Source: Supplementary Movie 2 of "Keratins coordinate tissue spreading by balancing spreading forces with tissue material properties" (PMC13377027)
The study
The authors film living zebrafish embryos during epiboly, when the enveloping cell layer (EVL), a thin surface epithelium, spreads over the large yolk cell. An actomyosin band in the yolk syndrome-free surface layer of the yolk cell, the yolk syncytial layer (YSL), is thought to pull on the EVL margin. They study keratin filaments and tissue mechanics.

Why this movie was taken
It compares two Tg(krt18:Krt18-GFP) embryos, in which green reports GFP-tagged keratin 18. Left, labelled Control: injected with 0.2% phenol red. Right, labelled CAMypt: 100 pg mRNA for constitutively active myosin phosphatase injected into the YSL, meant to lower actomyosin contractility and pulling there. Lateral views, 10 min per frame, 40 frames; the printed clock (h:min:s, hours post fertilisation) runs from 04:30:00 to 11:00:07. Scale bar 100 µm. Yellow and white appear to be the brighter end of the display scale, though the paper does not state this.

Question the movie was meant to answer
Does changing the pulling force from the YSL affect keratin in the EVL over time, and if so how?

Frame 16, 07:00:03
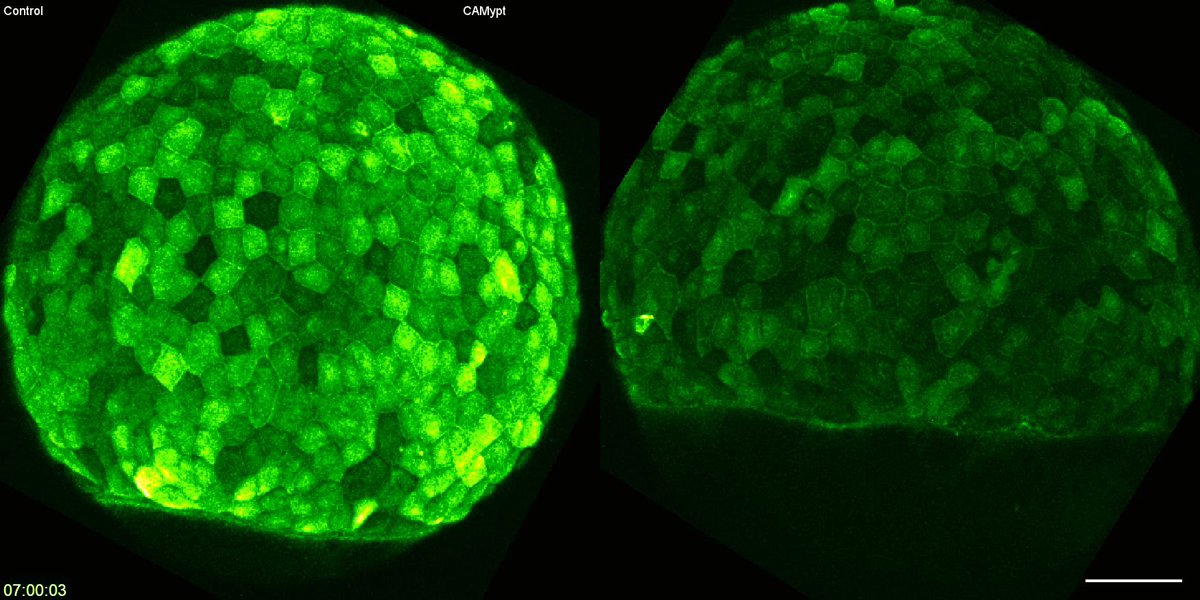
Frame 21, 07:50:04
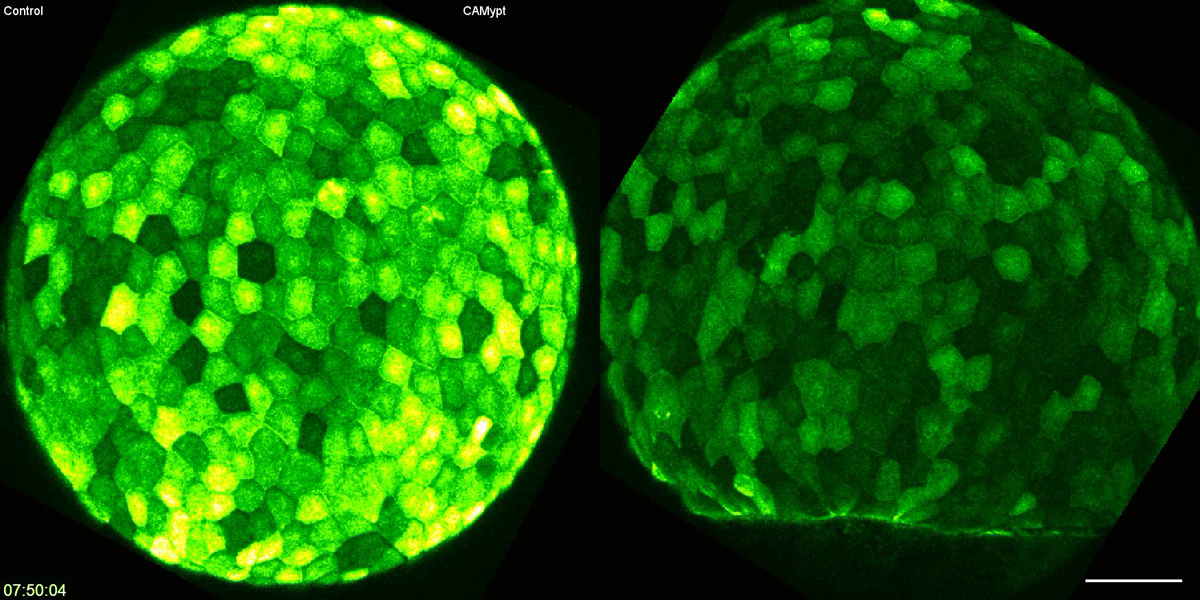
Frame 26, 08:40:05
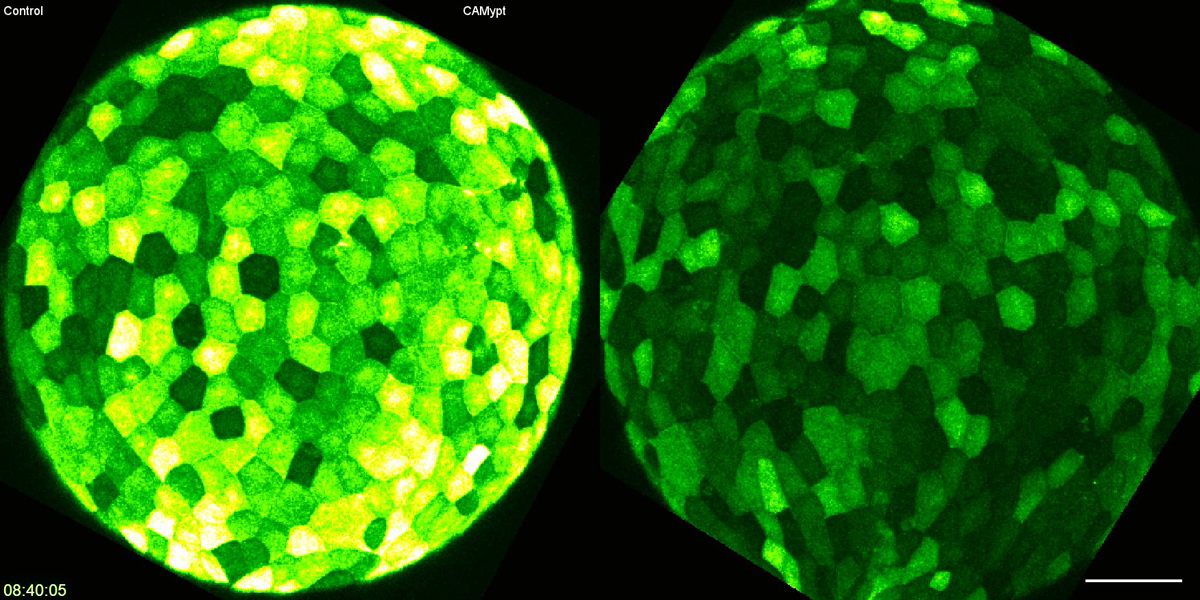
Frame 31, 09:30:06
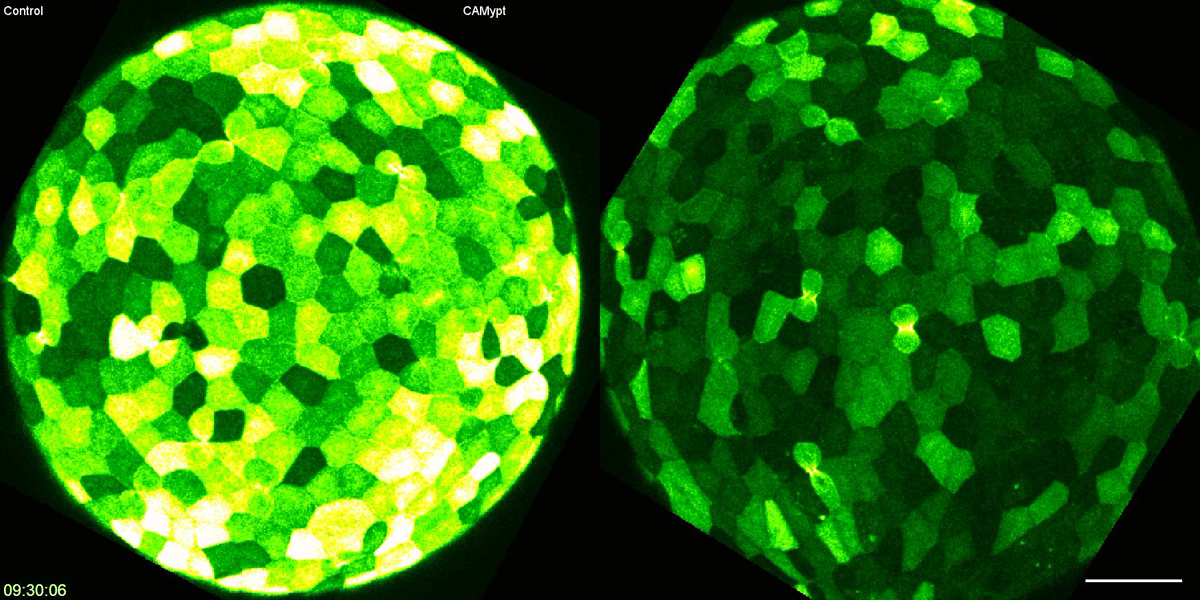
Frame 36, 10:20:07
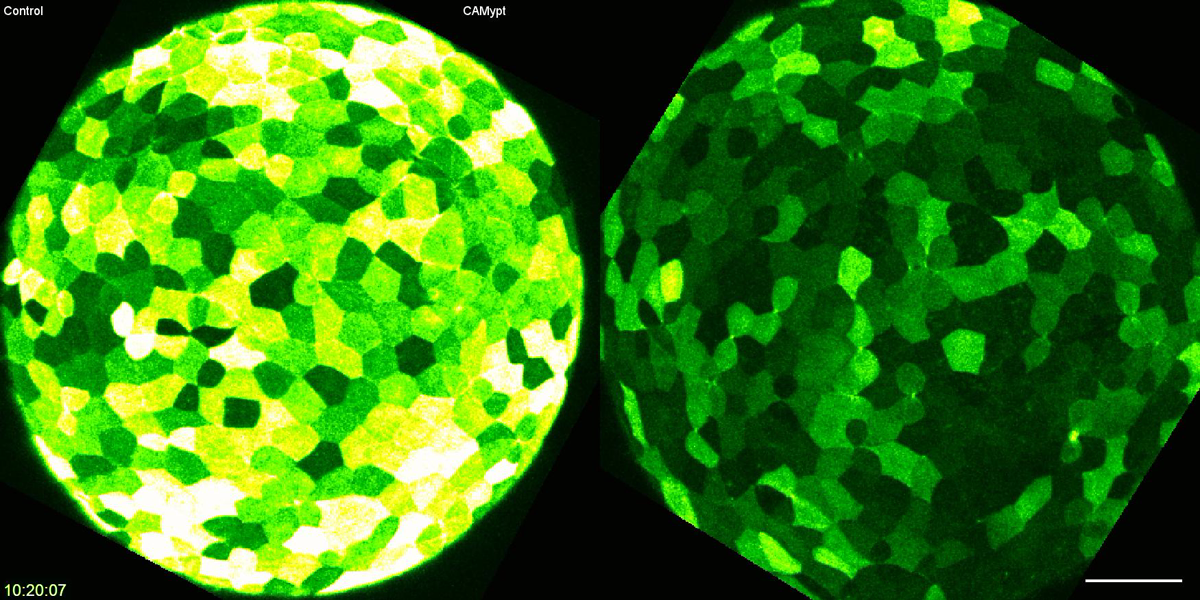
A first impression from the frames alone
Krt18 in the two EVLs diverges only after both margins have passed the equator, and the control keeps accumulating Krt18 after its visible sheet stops advancing. Seen: both sheets brighten in parallel to about 07:00 (ratio near 2.5 above background), then the ratio widens to about 3.2 at 08:40 and 4.5 at 11:00. Much of the control rise comes while its cells barely move and its margin is out of view. Inference: Krt18 accumulation may follow sustained load, or a delayed response to earlier load, rather than ongoing spreading. A fixed lower transgene dose predicts a constant ratio. Competing explanations are late thickening or compaction of the control sheet, different expression kinetics and embryo-to-embryo variation (one embryo per condition).

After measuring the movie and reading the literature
Late keratin brightness gap partly reflects cell spreading
In one pair of fish embryos the weakly pulled one falls further behind in keratin brightness late on, but about half or more of that added gap goes with its surface cells still being spread thinner, and the paper already plots the gap.

The first reader saw control Krt18-GFP pull away from CAMypt after 07:00 and keep rising once control cells stood still, and suggested a response to sustained or earlier load. What cannot be tested comes first: one embryo per condition, no neutral reporter, no thickness, processed colour only. Cause is therefore inferred throughout.

The brightness split is real. The raw ratio goes from about 2.6 to 5.0. But the colour table stretches the range that control enters near 08:00 and CAMypt never reaches; linearised, the ratio is 2.80 at 08:30 and 4.41 at 11:00. The break lies anywhere from 07:00 to 08:30 depending on region, background and scale, and both margins had passed mid-image well before. The control does brighten about 1.8-fold while its cells hardly move or expand.

Spreading matters. In 20 tracked patches per embryo, tissue expands 1.23-fold in control and 1.48-fold in CAMypt after 07:00; 19 of 20 CAMypt patches exceed the control median. Density gain is 2.26 against 1.68; area times density is 2.77 against 2.49. Across 16 combinations of geometry, background and scale, area accounts for 40-84% of the added gap. Against a full explanation, control keeps a 1.04-1.25-fold excess in all 16, so tension-dependent gain, thickening or error may supply the rest.

A second pair gives the same sign. In Movie 4 (12 patches each, 06:30-09:10) the spreading control expands 1.59-fold with density up only 1.10-fold, while CARhoA expands 1.12-fold with density up 1.73-fold; totals rise 1.75 and 1.93-fold, with overlapping ranges. So that control's flat brightness is not lack of accumulation. I had used it against the delayed-load idea and withdraw that. Movie 6's control brightens to 12-15 hpf, well after epiboly, so late accumulation alone does not point to load.

The paper already plots the split. Fig. 2C runs to 10.5 hpf and separates early. Supp Fig. 2B, by stage, shows overlap to about 70-75% and then divergence as CAMypt levels off. Fig. 6M simulates keratin curves fanning out with force. Keratin mRNA does not differ. I found no area-corrected total there.

Verdict: a real late split, inflated early by display, already plotted, with about half or more of it going with unequal spreading in this pair. The delayed-load reading is not supported, nor strictly excluded. What is left as new is the area-corrected comparison, in two pairs only, which the authors' segmented cells could test.

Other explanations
(1) Tension-dependent keratin gain (authors). For: Fig. 2C, n=5 per group, separates from 4.5 hpf; aspiration; CAMypt clones; and the x1.04-1.25 residual here. Against as sole cause of the late phase: area takes 40-84%. Probably contributes; about 0.25 as the main cause.
(2) Delayed response to earlier or sustained load (first reader). For: control rises while nearly still. Against: CAMypt tissue gains x2.3-3.0 in total too; Movie 6 control brightens hours after epiboly, as ordinary developmental accumulation would; keratin partly falls within minutes of aspiration release (Supp Fig. 2F). No test here separates it cleanly; about 0.05. My earlier use of Movie 4's flat control against this rival is withdrawn: its total rises x1.75, so its plateau goes with dilution.
(3) Different transgene dose or embryo brightness. For: the pair differs 2 to 3-fold at 04:30, whereas published group means are nearly equal then. It sets the offset; it predicts a constant density ratio only if areas change equally.
(4) Pure display artefact. Rejected: ratio still reaches about 4 after linearising. Under 0.05.
(5) Control compaction or thickening. Compaction is small (area x1.30 at frame 31, x1.22 at frame 40). Thickening not measurable; it could underlie part of the residual.

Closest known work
PMC13377027 (opened; nearest): same reporter and experiment; reports lower, delayed keratin in CAMypt and plots the late split (Supp Fig. 2B). Left as possibly new: the area-corrected comparison.
PMC13558057 (opened in passages): stretched MDCK domes; keratin-18-GFP bundles slowly and does not revert on deflation. Same: slow response to sustained stretch. Differs: organisation, not amount; cultured cells.
PMC4379186, PMC12193469 (keratin turnover) and PMC6778804 (periderm transcriptome): search abstracts only, not opened; leads, not tests.

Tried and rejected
Raw R+G+B as intensity: non-linear. Single change at 07:00: break spans 07:00-08:30. Equator as trigger: passed earlier. Fixed boxes alone: tissue moves through them; replaced by tracked patches. 'Equal total gain' from my first version: narrowed, because all 16 settings leave an excess in control. Movie 4 plateau as evidence against delayed load: withdrawn. Forward-backward flow error and the first version of these tests gave no output, so tracking is checked only by eye and by the second patch grid. Automatic outline failed; geometry set by eye and varied. Movie 3 frame 10 dip ignored.

